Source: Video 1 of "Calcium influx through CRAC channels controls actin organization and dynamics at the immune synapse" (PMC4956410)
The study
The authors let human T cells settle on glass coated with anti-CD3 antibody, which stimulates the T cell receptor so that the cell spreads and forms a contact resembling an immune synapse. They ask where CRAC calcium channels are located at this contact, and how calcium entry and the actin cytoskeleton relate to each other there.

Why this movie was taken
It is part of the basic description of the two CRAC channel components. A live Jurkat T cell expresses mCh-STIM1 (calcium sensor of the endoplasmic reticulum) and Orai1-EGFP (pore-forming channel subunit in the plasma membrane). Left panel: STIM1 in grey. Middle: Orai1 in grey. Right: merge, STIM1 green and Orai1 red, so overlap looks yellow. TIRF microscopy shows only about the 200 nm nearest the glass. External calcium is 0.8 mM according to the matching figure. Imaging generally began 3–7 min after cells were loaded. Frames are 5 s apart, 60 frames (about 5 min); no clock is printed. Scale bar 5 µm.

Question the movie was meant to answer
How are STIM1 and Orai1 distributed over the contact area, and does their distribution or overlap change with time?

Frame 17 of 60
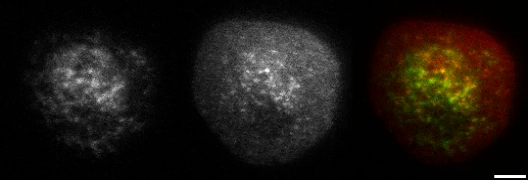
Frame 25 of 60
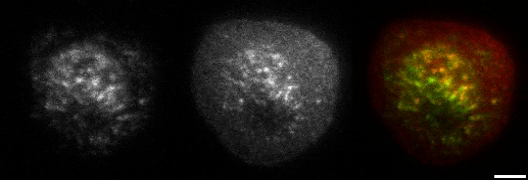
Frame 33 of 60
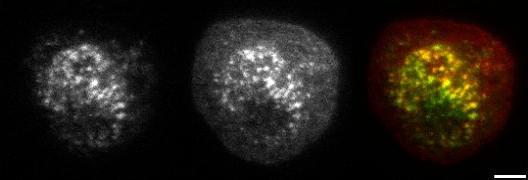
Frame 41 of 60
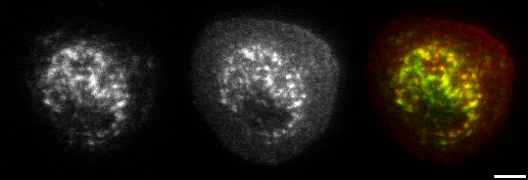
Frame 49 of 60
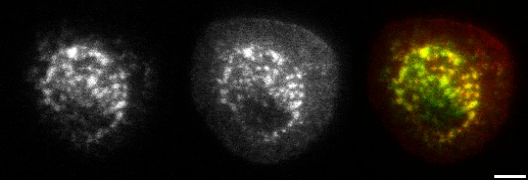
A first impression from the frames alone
STIM1 persists over a zone that loses Orai1 and never fills with shared puncta. Seen: diffuse STIM1 remains over the central side of this zone while Orai1 there is low, fell by about a quarter by 150 s (summary), and stays low as neighbouring junctions become strongly shared. Known: activated STIM1 at a junction should trap Orai1. Inference: STIM1 here may be in ER that enters the TIRF field without forming a competent junction, the plasma membrane may be raised or exclude Orai1, or local Orai1 may have drained into the surrounding puncta. Any of these would mean that STIM1 near the glass is not enough for channel capture.

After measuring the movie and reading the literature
Calcium sensor stays where its channel thins out
In one T cell spreading on glass, one small patch of the contact kept its STIM1 calcium-sensor signal while its Orai1 channel signal fell by about 30%, partly in step with a fall over much of the outer contact, and it gained almost none of the bright shared spots that filled the rest; the cause cannot be told from this movie.

No membrane dye or junction marker exists in this movie, so the test that would settle the question cannot be run. What follows is one patch in one cell.

A T cell pressed on a stimulating surface builds sites where STIM1, in the endoplasmic reticulum, captures Orai1 channels in the surface membrane. Here nearly the whole centre of the contact becomes studded with shared spots. One patch, roughly 5 by 4 µm, does not.

The first reader's observation holds on the patch's central side. Orai1 fell 26% by about 150 s and 32% by the end while STIM1 was kept. The combination is rare: it occurred in 3 of 95 STIM1-bearing tiles, all at this patch, whereas 68 of 95 gained Orai1. At matched STIM1 brightness the patch ended with about half the Orai1 found elsewhere. Bright Orai1 peaks stayed at one or two, but rose from 7 to about 28 in a larger reference field.

Several measurements narrow this. STIM1-poor lamella all round the cell also fell, to 0.81-0.90, so only about 10-20% of the loss is special to the patch; the lamella just below did not fall. The patch was poor in Orai1 from the first frame, and ends at about the level of that lower lamella. In its outer half STIM1 fell, rim puncta encroached, and the patch shrank by about a fifth; weak shared specks persist. The slight central STIM1 rise may be glow from brighter neighbours.

The cause is untested. Evanescent light reaches far deeper than the gap at a working junction, so STIM1 can look near without being docked. I favour undocked STIM1-bearing membrane under a perhaps slightly raised surface membrane, at about even odds. A lift near 35 nm would mimic the Orai1 loss (assumed 100 nm decay). Others have imaged a T cell synapse patch raised about 100 nm and, in gland cells, reticulum too far from the membrane to form complexes. A raised membrane alone should dim STIM1 too; it did not centrally, but STIM1 rose 2.4-fold elsewhere and could mask this. General loss of diffuse Orai1, by bleaching or drainage, is the main rival. Active exclusion has no direct support.

Published Figure 1A displays the patch, and Figure 1C the void, without comment in the passages read; Figures 2 and 4 do not show Orai1. No other listed video carries Orai1, and none of three opened shows a comparable ER or STIM1 patch.

The pixels are real. That STIM1 brightness near the glass need not mean channel capture is fair but largely expected; a new barrier to capture is not shown.

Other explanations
1. General loss of diffuse Orai1 by bleaching and/or drainage into puncta, acting on a patch that was poor from the start (about 0.3). For: lamella all round fell to 0.81-0.90, and the main puncta field rose 82 to 118 by frames 31-36. Against: lower lamella beside the zone did not fall (0.99-1.09), lamella loss does not grow with closeness to puncta as local drainage would predict, and the central zone fell further, to 0.68-0.74 within 9 px. It also does not say why STIM1 there failed to trap Orai1.

2. Raised membrane plus deeper ER as sole cause (part of the 0.5). For: the lower-left zone dims in both channels (Orai1 0.84, STIM1 0.71 at y 122, x 82). Against: central STIM1 was 1.0-1.4. Not excluded: STIM1 elsewhere rose 2.4-fold (49.7 to 118.3), so parallel dimming could be masked.

3. Active exclusion or endocytosis of Orai1, or STIM1 near the membrane but unable to capture it (about 0.08). For: low Orai1 at matched STIM1. Against: no direct evidence; weak shared specks occur.

4. Artefact (about 0.12). Misregistration and duplicate frames are excluded. The sawtooth in sharpness looks like compression (inference), but published stills and sharp frames agree. Glow from neighbouring STIM1 could supply most of the small STIM1 rise; with a tail of 30% it would supply about 4-12 of the roughly 40 levels present.

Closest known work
Nearest: PMC2887489 (opened), pancreatic acinar cells after store depletion. Orai1 is present apically, but STIM1/Orai1 assemble only basolaterally; ER-membrane gaps exceed 47 nm where ribosome-free terminals are absent. Same: ER geometry limits where complexes assemble. Differs: there STIM1 puncta are missing and Orai1 is present, the reverse of here. Left as new: a T cell contact patch with STIM1 signal kept and Orai1 falling, n = 1.

PMC8587899 (opened): T cell synapse, central patch inside a ring raised about 100 nm. Same: ring round a raised patch. Differs: TCR, fixed cells on bilayers, no ER or Orai1.

PMC4406124 (opened): STIM1L traps Orai1 without enlarging cortical ER, and more slowly than STIM1. Same: STIM1 near the membrane and Orai1 recruitment are separable. Differs: fibroblasts, isoforms, no zone.

PMC8583858 (opened): Orai1 residence at the Jurkat synapse; passages read show no zoning inside the contact.

PMC4956410 is the source.

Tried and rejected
My first statement that bleaching was excluded rested on lower, left and right lamella boxes; the all-round lamella test came out against it and it is withdrawn. A quadratic lamella fit predicted zone Orai1 of 49-65 but extrapolates badly into the interior; log-linear was used. A sliding-window search for the greatest Orai1 loss gave two scattered groups; its centroid is meaningless. Correlation of intensity with sharpness gave zone Orai1 -0.48 to -0.50 and STIM1 near zero; the sawtooth looks like a codec pattern, so no depth inference was drawn. The broad 'central side' box was dropped because it includes puncta.

